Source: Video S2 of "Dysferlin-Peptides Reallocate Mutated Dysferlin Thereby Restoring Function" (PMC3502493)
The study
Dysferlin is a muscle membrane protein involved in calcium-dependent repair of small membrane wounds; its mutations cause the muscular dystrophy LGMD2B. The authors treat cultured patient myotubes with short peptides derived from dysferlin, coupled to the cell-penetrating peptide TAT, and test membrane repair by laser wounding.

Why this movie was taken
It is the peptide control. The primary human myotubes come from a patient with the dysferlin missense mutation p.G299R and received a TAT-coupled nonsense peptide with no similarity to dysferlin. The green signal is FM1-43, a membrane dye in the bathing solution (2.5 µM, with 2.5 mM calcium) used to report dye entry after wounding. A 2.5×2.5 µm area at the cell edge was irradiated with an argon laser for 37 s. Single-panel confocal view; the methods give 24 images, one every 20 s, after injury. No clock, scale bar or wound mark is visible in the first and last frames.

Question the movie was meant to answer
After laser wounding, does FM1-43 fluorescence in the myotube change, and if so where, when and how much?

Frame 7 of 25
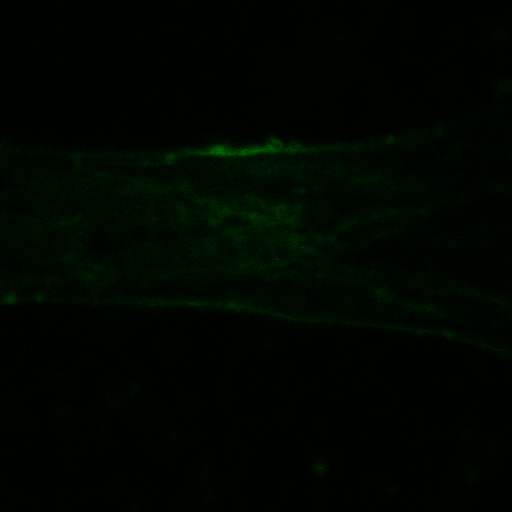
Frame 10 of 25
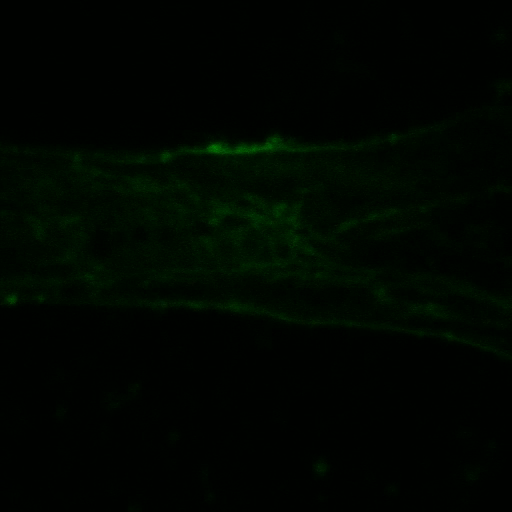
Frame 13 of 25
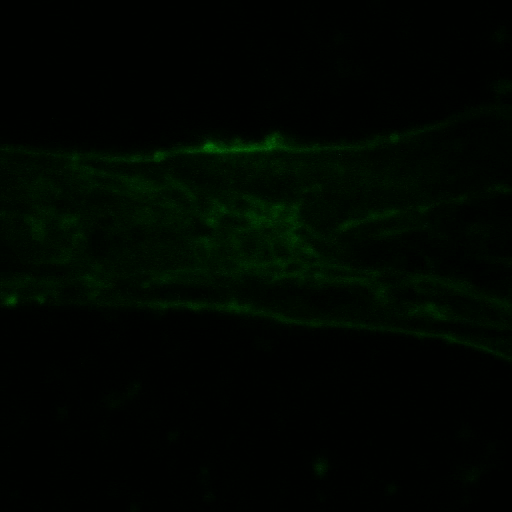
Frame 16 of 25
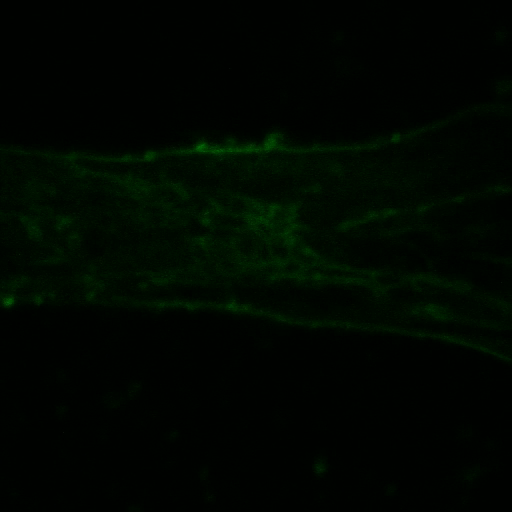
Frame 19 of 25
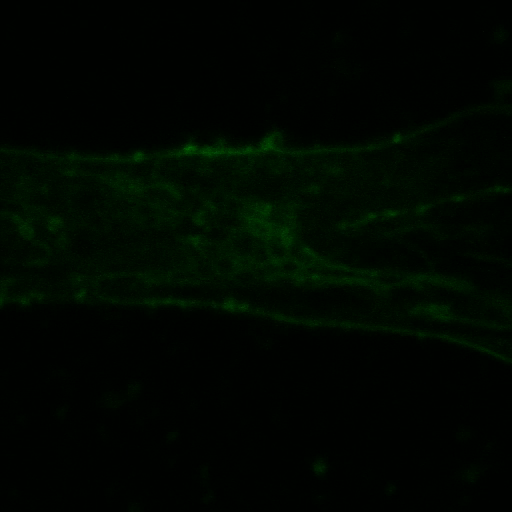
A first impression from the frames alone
The injured cortex yields by about 70% while neighbouring edge stretches little, with no visible new burst of dye. Seen: one knob slides along the cell while the other lags. The edge between them lengthens by about 70%, against about 15% on either side, and its line thins while total stain is roughly conserved. Lipid bilayers tear after a few percent of area strain (established), so this membrane must unfold, be supplied from reserves or flow in. Inference: the wound leaves a strip of cortex with weak spectrin/actin support and spare folded membrane, so load concentrates there. A wound that can lengthen this much without an obvious second influx separates mechanical weakness from permeability, which the FM1-43 assay does not score.

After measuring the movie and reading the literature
Wound edge stretches, but so does opposite edge
In one laser-wounded muscle cell the injured stretch of edge lengthens by about 65-85%, but the unwounded opposite edge stretches almost as much at nearly the same place while the cell interior stretches less, so the movie does not show that the wound itself is specially weak.

The claim that fails is the explanation, so it comes first. Calling the wound mechanically weak requires the uninjured edge of the same cell to stretch much less. It does not. In the one cell filmed here, bright nodes on the unwounded lower edge at x~196 and ~234 part from 36-42 to 76 px between frames 12 and 25, nearly level with the wound. An independent forward-back tracker gives +47% over a 50-px lower segment and +55% over a 59-px wounded segment.

The measurement itself stands. FM1-43 lights up the wounded edge between frames 2 and 3 and knobs form. The left knob then slides left while the right one lags. Their separation grows 85% from frame 7, or 65% from frame 11, against 9% and 13% in the neighbouring marked segments. Nearly all of it lies between the middle and right knobs; the left part of the patch hardly changes. Debris is still and nothing is saturated.

My alternative is also limited. Uniform stretching of the whole cell is not enough: over the same zone the interior extends by 0.09-0.20, the upper edge by 0.42 and the lower by 0.32. So both edges strain or slip beyond the interior. This is seen; what pulls them (contraction outside the frame, lost adhesion) is untested.

Several results favour some wound contribution. The upper edge starts earlier, +14% in frames 7-12 while the lower is flat, and strains somewhat more. In S1 a segment covering much of the wound lengthens 42%, its flanks -13% and +11%, although its unwounded edge also lengthens by 19% and 50%. In S3 the segment containing the wound shortens by 10%; S4 has no trackable marks. That is partial repetition in 1 of 3 movies. No unwounded cell was filmed, so whether wounding triggers the movement cannot be asked.

The line dims as it lengthens, but a neighbour that barely stretched dims by a third as well, and total stain is constant only from frame 11. No second dye burst of the first one's size occurs. A slow or small leak is not excluded: cytoplasm is already stained, and dye left of the knobs keeps rising.

The paper scores only dye entry, and Figure 3B shows this cell only to 120 s. The nearest paper opened, on zebrafish myofibres, reports sliding repair patches followed by contraction after large wounds. What remains new is a strain measurement in one cell, with an ordinary reading more likely than a special one. Interest is low.

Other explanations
(1) Weak wound cortex as the main cause: about 0.15; as an added contribution: about 0.3. For: strain within the stained patch, earlier start, upper strain greater than lower, S1 segment +42%. Against: near-equal stretch of the unwounded edge, rigid L-M, S3 shortens over its wound. The deciding tests (cortex label, tension probe, blebbistatin) cannot be run on these files. (2) Deposits slide over, or unroll from, a membrane that itself stretches little: about 0.25 as a contributor on the upper edge. For: FM1-43 marks deposits as well as membrane; stain conserved from frame 11; patches slide in zebrafish (PMC5031802). Against: B1, outside the knobs, moves with L; the lower edge has no wound deposits yet its nodes part too. (3) Drift or tracking artefact: under 0.03 for the upper edge (still debris, return errors within 3 px); about 0.1 for the lower edge, where marks are dim and some points failed (return errors up to 5 px in the points used). Focus change could alter which edge is sectioned; not testable in one plane.

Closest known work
PMC5031802 (passages opened), nearest: after larger laser lesions in zebrafish myofibres the repair patch slides, followed by secondary Ca2+ influx, cell shrinkage and contraction. Same: wound-associated material moves along a deforming muscle cell. Differs: the patch slides as a whole, in vivo, without strain measured between marks, and the cell dies. Left as new: only the strain numbers, in one cell, for both edges. PMC11672324 (passages opened): membrane tension regulates wound repair; the passages show no edge-strain map. Abstracts only: PMC6488599, caveolae buffer tension in human myotubes; PMC7409186, annexin-A6 cap at laser wounds in human muscle cells. My searches found no paper measuring strain between deposits on a wounded edge; that is a limited search.

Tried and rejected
My first explanation, a uniform lengthwise stretch of the whole cell, was cut back after the matched interior test: interior 0.09-0.20 against edges 0.32-0.42. Dense optical flow returned no output; replaced by patch tracking. First lower-edge tracks jumped between nodes; redone; the node at x~163 still switched and is not used. Cell-width trace jumped between features and is not used, so thinning of the cell is untested. The first kymograph crop clipped the edge line. Wound-cluster widening in S1, S3 and S4 reflects deposit growth and is not used as strain. S5-S7 (atomic force wounding) and S8 (peptide imaging) not opened: different assay.

